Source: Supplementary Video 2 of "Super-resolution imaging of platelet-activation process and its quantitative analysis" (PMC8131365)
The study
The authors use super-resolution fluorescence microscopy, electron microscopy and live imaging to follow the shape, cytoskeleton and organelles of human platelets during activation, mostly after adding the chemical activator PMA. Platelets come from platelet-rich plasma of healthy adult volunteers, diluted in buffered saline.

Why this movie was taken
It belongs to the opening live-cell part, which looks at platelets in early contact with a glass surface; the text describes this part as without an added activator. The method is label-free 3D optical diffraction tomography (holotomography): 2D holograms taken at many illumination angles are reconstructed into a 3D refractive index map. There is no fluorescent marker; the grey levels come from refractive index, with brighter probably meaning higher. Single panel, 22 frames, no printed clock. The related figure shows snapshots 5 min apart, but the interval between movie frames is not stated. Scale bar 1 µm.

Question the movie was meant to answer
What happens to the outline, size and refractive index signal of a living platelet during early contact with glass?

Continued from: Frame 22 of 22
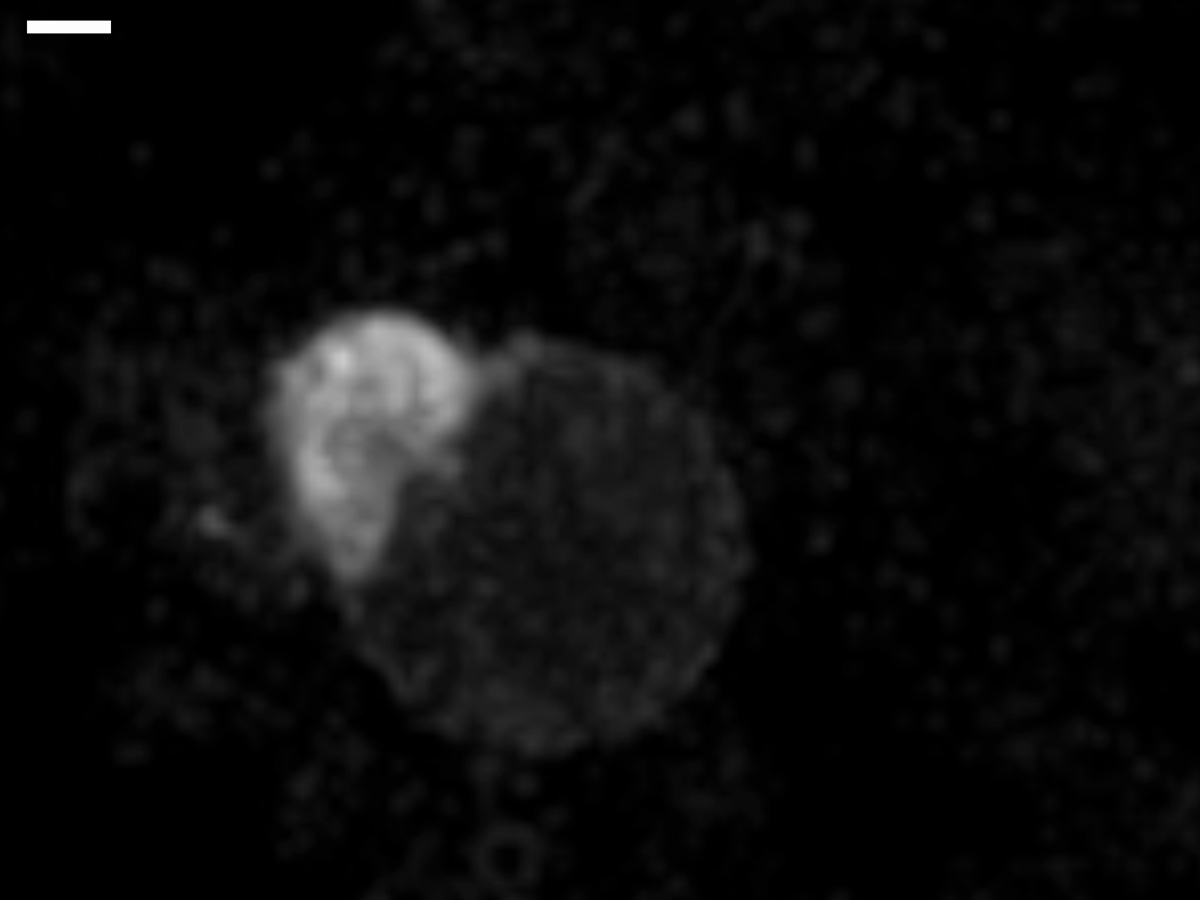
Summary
A resting platelet is held as a compact disc by a microtubule ring and an actin-spectrin cortex. Where the cortex weakens, internal pressure can push the membrane outward. Times are given as frame numbers because the frame interval is unknown.

In frame 1 the platelet was already activated, with a dense body about 3 µm across and a filopodium about 2 µm long. From frames 3 to 5 one flank inflated into a smooth, dilute balloon. The balloon grew from about 2.5 µm in frame 5 to 2.9 in frame 7, 3.9 in frame 14, 4.0 in frame 16 and 4.9 in frame 22. Its width rose almost steadily, by about 0.14 µm per frame, and departures from that line stayed within about 0.1 µm, so no real pause is shown. Salt and water entry, perhaps driven by calcium, is the likeliest cause. The dense body resisted swelling, probably through its remaining cytoskeleton and packed organelles, but it hollowed on its balloon-facing side in frames 20–22. The filopodium retracted gradually, from about 1.9 µm in frame 3 to 0.8 in frame 14 and 0.3 in frame 18, and had merged with the body by frame 20. No lamellipodium or rupture was seen.

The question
For this platelet, the outline changed from compact and angular (frame 1) to a dense body carrying one round balloon (frames 5–22). Projected area roughly tripled, from about 7 to 22 µm², almost entirely through the balloon. Refractive index signal split in two: in the balloon it fell about fourfold from frame 5 to 22, while the body dimmed by roughly a quarter as the balloon formed (frames 1–7) and then changed little.

This looks like ballooning, not classical spreading. The shifts between frames 3 and 20 are shared, mostly to within about 0.1 µm, by a cell in the companion movie (Supplementary Video 1). They are therefore field motion, and this platelet kept its place and orientation, as expected if it is attached. The platelet in that companion movie extended moving filopodia but did not balloon, so glass contact alone does not always lead here. The movie cannot show what triggered the change. It is one platelet, uncalibrated and without a non-adherent control, and focus or tilt may affect internal patterns.

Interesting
1. The platelet may draw on a membrane reserve. A 4.9 µm sphere needs about 75 µm² of membrane, against roughly 25 µm² for a smooth 3 µm disc. The open canalicular system or fused granules could supply it. Confidence is moderate, because the balloon's height is unknown. Measure surface area in 3D, label surface membrane before swelling, and follow granule-membrane markers.

2. The platelet may have become procoagulant without added activator. Balloons on collagen form by salt and water entry and expose phosphatidylserine (PMC6012506), and need external calcium (PMC5459805). Confidence is low to moderate. Image a calcium indicator with annexin V or lactadherin, then chelate calcium, block chloride channels or raise external osmolarity. Losing aquaporin-1 did not reduce ballooning in mouse platelets (PMC6012506), so blocking that channel is a weak test. Compare passivated glass.

3. The body may feed protein into the balloon. From frames 7 to 22 balloon volume rises between four- and fivefold if spherical, yet its signal falls only about threefold, while the body's balloon-facing side hollows. Confidence is low, because the grey scale is uncalibrated and the late signal is near background. Integrate dry mass per compartment, and track tagged cytosolic protein and actin.

